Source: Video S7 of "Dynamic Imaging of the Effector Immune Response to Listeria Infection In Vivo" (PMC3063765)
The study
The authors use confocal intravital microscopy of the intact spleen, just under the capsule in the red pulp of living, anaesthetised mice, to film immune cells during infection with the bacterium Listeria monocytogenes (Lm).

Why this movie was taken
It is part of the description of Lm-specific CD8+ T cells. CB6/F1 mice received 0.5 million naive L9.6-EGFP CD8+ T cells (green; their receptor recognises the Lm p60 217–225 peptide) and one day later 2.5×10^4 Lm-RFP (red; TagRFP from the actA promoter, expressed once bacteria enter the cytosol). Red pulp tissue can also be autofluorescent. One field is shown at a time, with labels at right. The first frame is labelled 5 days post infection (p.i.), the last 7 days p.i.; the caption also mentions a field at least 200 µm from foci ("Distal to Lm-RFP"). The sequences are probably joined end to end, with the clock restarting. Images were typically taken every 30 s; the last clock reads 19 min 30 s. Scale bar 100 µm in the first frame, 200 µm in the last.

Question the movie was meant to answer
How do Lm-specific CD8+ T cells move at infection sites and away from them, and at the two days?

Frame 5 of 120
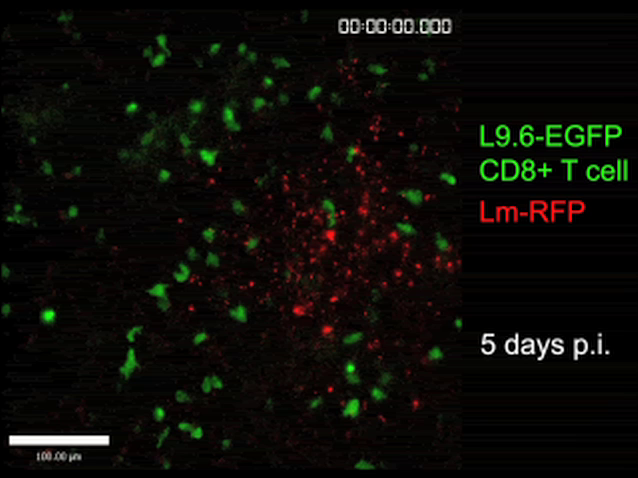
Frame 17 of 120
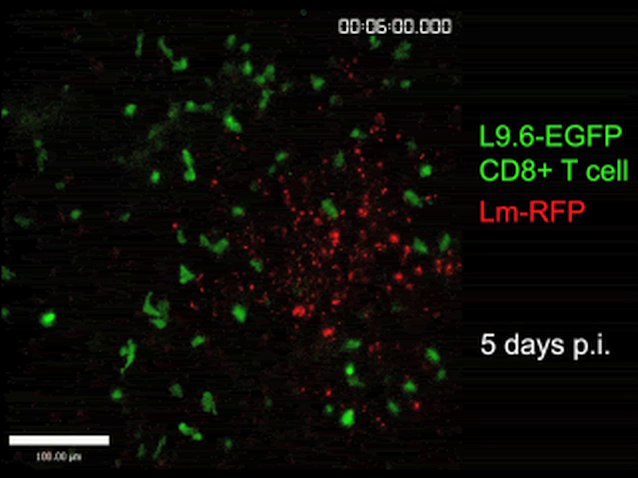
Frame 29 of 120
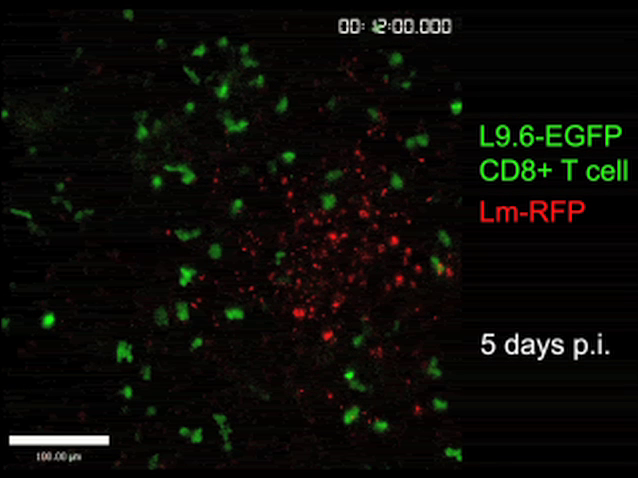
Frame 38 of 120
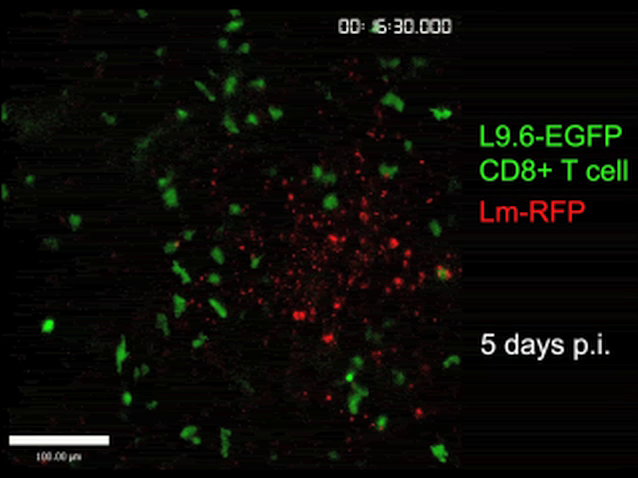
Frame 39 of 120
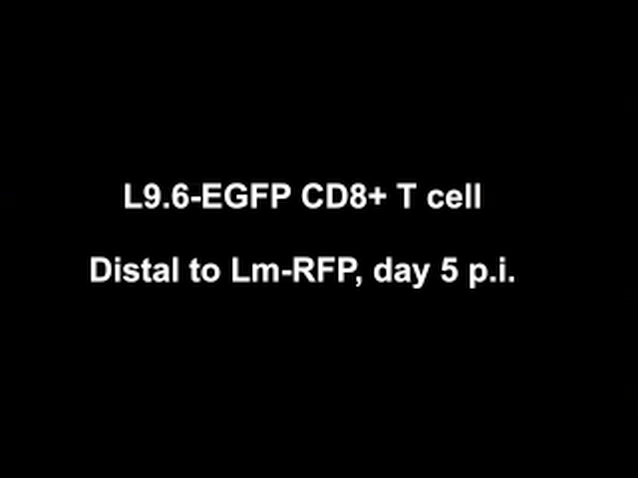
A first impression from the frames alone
A dim, granular EGFP body holds its site while brighter T cells drape over it. A dim, mottled EGFP body about one T cell across stays at nearly the same place at the rim, except around frames 18–21, when overlap makes it hard to separate. Brighter L9.6 cells touch it, wrap around it and slide off it. The notes call it only an 'irregular neighbour', but it resembles the dim lobed body in the day 7 field. If both are one kind of object, T cells may gather at phagocytes that have eaten EGFP+ T cell material, at dying T cells, or at antigen-presenting cells that took EGFP membrane from T cells. Any of these could be a contact hub marked by T cell material, not by bacterial signal. An out-of-focus T cell is the ordinary alternative.

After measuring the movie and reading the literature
Dim green body is probably an ordinary T cell
A faint green body that brighter T cells seem to wrap around at the edge of a spleen infection site looks and moves like a faint, slow T cell, and nothing measured shows that it attracts the others, though the test for attraction was weak.

What the movie cannot test comes first: there is no z-stack and no marker for dendritic cell, macrophage or cell death, so the body's identity, and whether touching outlines really touch, are open. The contact test is weak too: it would flag only contact in about 88% of frames.

What is seen: at the left rim of the day 5 focus one dim green body about the size of a T cell persists through frames 5-38. Brighter T cells abut it, overlie it in frames 17-23 and move off.

It does not quite hold its site. After removing about 5 px of field drift it ends about 14 µm from its start, at 2.3-2.9 µm/min, with 12 of 33 steps arrested, and it grows a tail at the end. The paper reports a mean of 3.64 µm/min and an arrest coefficient near 0.37 for L9.6 cells in day 5 foci. My speed includes jitter, so the match is approximate.

Its brightness is at the dim end of a continuous range of 82 tracks, with edges as sharp as its neighbours' and no extra red. Objects of this brightness are 15% of objects here and 34% in the distal field, so dimness does not mark the focus.

Contacts: a bright cell is within 10 px of its centre in 13 of 34 frames, against 31-42% expected from local density. So there is no excess, but an attraction of moderate strength would be missed.

Some measurements go the other way. Of 9 dim tracks rarely bright themselves, this one is the most contacted (42%; others 0-23%), though 0 of 9 exceed local density. Late in the clip it is third most mottled of 23 dim segments, though among the least mottled early, and its pattern is less persistent than in 7 other dim cells, which argues against fixed ingested granules. Defocus, the usual reason for dimness, is not supported: only 1 of 40 tracks crosses from dim to bright.

The day 7 lobed object is larger and fixed; I would not join the two. Video S8 has dim cells, but none was seen with brighter cells draped over it; S9 and S10 cannot test it.

The nearest opened paper is the source itself: Figure 6 plots slow L9.6 cells at foci, and Figure 8I and Video S10 show T cells clustered on dendritic cells. Figure 7 holds only speed plots; Text S1 was unavailable.

I conclude that this one body is most likely (about 70%) a dim ordinary T cell. That it is a phagocyte or antigen-presenting cell carrying T cell material is possible but unproven.

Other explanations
1) Phagocyte holding EGFP T cell material: about 12%. For: slow, mottled late (CV third of 23), most contacted of 9 clean dim tracks. Against: mottling absent early and the pattern less persistent than in 7 other dim cells; red 20-25, like other dim cells; compact; no engulfment seen.
2) Dying or dead T cell: about 7%. For: slow, slightly dimmer late (55 to 50). Against: no rounding, blebbing or fragmentation in 16.5 min; area steady; changes shape and moves at the end.
3) Antigen-presenting cell with EGFP taken by trogocytosis: about 4%. Against: signal fills a compact body, with no dendrites. No CD11c label here.
4) Autofluorescent red pulp cell: about 3%. Against: red is not raised and it moves; the diffuse patches in these fields are larger and fixed.
5) True contact hub of any identity: about 8% (overlaps the above). Not shown, and not excluded: the contact test could detect only near-continuous contact.
6) Same kind of object as the day 7 lobed body: unlikely. That one is larger, multi-lobed and fixed. Its contact score of 1.00 (p 0.033, 0.079, 0.17 at three gaps) includes its own bright lobes.

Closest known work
PMC3063765 (source, opened) is nearest: L9.6 T cells slow at foci and cluster on dendritic cells; hubs there are marked by CD11c-EYFP, not by dim EGFP. PMC5958313 (opened at passages): same L9.6 T cells in Listeria-infected liver; motility varies with location; no dim EGFP hub in those passages. PMC8442869 (opened at passages): memory CD8 T cells arrest in red pulp monocyte clusters, called hubs; these are host cells. PMC4283639, PMC8151334 (trogocytosis reviews), PMC2902518, PMC12759086: not opened. Left as new: only an unproven possibility that one dim EGFP body is a host cell carrying T cell material.

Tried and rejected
Overlap test: bright pixels inside the dim footprint were brighter than outside in frames 19-21 (142-149 vs 118-129) but not in 18 (121 vs 133); it may be the bright cell's own centre, so not used. Contact-test controls: a gap between two cells was uninformative, the day 7 body confounded by its own lobes. Contact test on 16 dim tracks: 5 pass, all self-bright. Depth crossing: only 1 of 40 tracks goes dim to bright, so defocus unsupported. My first statement that S8 had no comparable dim cells was too strong; dim cells are there. Searches gave no closer case.

